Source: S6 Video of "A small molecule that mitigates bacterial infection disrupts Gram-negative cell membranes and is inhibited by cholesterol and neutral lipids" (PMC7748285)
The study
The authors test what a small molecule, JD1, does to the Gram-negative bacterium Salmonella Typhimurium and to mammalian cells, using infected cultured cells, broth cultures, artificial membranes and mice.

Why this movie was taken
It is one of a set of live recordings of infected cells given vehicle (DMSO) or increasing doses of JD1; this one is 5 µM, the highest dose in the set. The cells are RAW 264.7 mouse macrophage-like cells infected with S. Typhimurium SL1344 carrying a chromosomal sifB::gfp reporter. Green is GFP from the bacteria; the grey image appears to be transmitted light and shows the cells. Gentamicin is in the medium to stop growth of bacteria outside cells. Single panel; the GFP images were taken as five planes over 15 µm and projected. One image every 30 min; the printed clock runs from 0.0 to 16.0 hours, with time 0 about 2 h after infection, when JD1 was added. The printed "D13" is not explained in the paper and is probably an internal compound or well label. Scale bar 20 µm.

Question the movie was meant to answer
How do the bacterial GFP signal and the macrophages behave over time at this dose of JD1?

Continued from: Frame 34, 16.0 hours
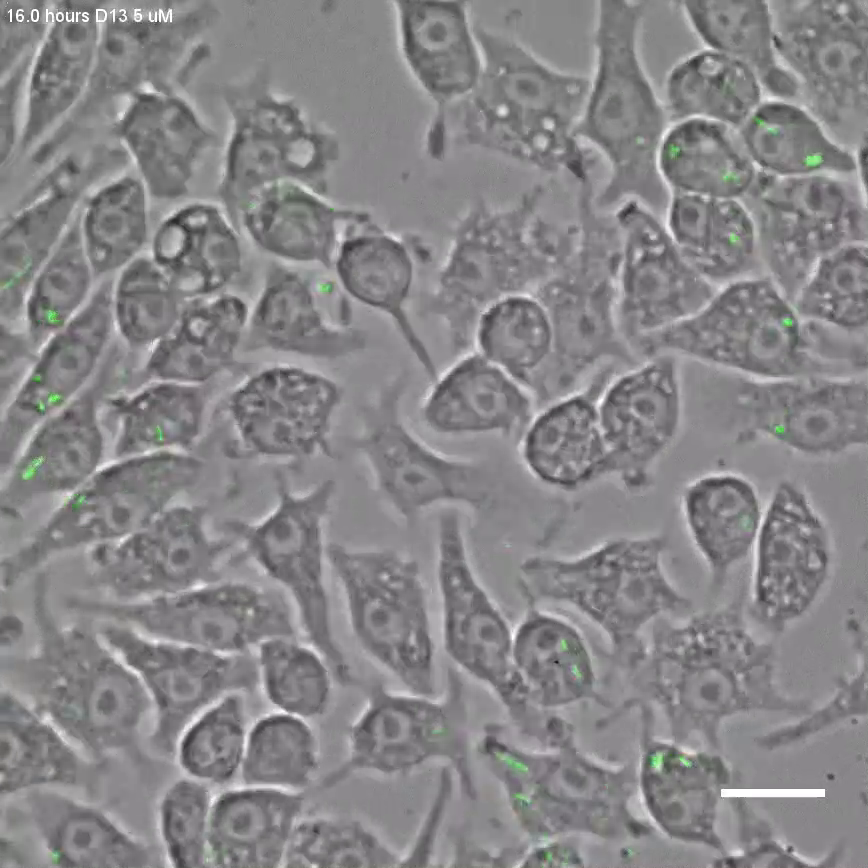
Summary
*Salmonella* inside a macrophage switches on SPI-2 genes in its acid vacuole, so sifB::gfp reports bacteria that sensed that compartment and made protein; bacteria that leave SPI-2 off stay invisible (PMC12677785). At 0 h the macrophages held small, mostly faint foci. GFP across the field then rose about eightfold to a peak near 8 h, so bacteria went on making reporter after JD1 was added, as elongated groups that kept rearranging. From about 9 h the total fell, and from about 13 h it stayed near 40% of the peak, with some groups fading and others persisting. No host filled with bacteria. One infected macrophage lysed between 2.5 and 4 h, leaving a GFP focus beside its ghost. Other pale or swollen hosts that looked close to death recovered or stayed intact where they could be followed. Macrophages crawled, spread and divided throughout: a large infected sphere divided by 8 h and another by 9.5 h, partitioning the bacteria. Vacuoles became prominent from about 11 h, and at 16 h the macrophages formed a denser, mostly intact population with scattered bright bacteria.

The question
At 5 µM the bacterial signal rises until about 8 h, declines to about 13 h and then levels off without disappearing, while the macrophages mostly survive, move and divide, with one clear lysis. The vehicle movie is very different: hosts fill solidly from about 8 h, and GFP is still rising at 16 h, when its total is more than 50 times that at 5 µM. In the 0.56 and 1.7 µM movies the signal also peaks, near 8 to 9 h, and then falls, with no host filled in the frames viewed, so the containment goes with JD1 and not with host control alone. It does not grade clearly with dose across these single fields. Other work reports that JD1 damages the *Salmonella* inner membrane when the outer membrane is compromised, and kills the bacteria in macrophages at concentrations about 30-fold below those that disrupt host membranes (PMC8510524). That fits the tolerant hosts here, but the movie reports neither bacterial membranes nor viability. Dimming could reflect bacterial death, lower sifB expression, bleaching or movement out of focus.

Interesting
1. Macrophages without visible GFP also become vacuolated. JD1 is not required for this, since vehicle-treated macrophages in an infected culture fill with pale vacuoles too. JD1 may still contribute: in the Nile red movies, with no infection described, lipid-rich spots become more abundant over 16 h at 4 µM but not at 0.25 µM. Infection signals and JD1 might therefore both load macrophages with lipid. That the vacuoles here are lipid is a guess. Infected and uninfected cells with and without JD1, stained for LAMP1 and neutral lipid, would tell.

2. Bacteria can pass to one daughter as a group: at 8 h only one of the two central sisters has GFP, whereas at 9.5 h both daughters at lower right do. Clustered vacuoles may make inheritance uneven, creating lightly infected cells without killing. I am sure of these divisions, not of how general either pattern is. Track many divisions with a membrane marker and a constitutive bacterial reporter.

3. Some bacterial groups form bars or streaks, one about 8 µm long and 2 µm wide at 9 h that shortened to 5 µm half an hour later. Its width and rapid change favour aligned bacteria, perhaps in one vacuole, over a filament from blocked division. Confidence is moderate. Super-resolution imaging of bacterial envelope, FtsZ and LAMP1 would distinguish them.

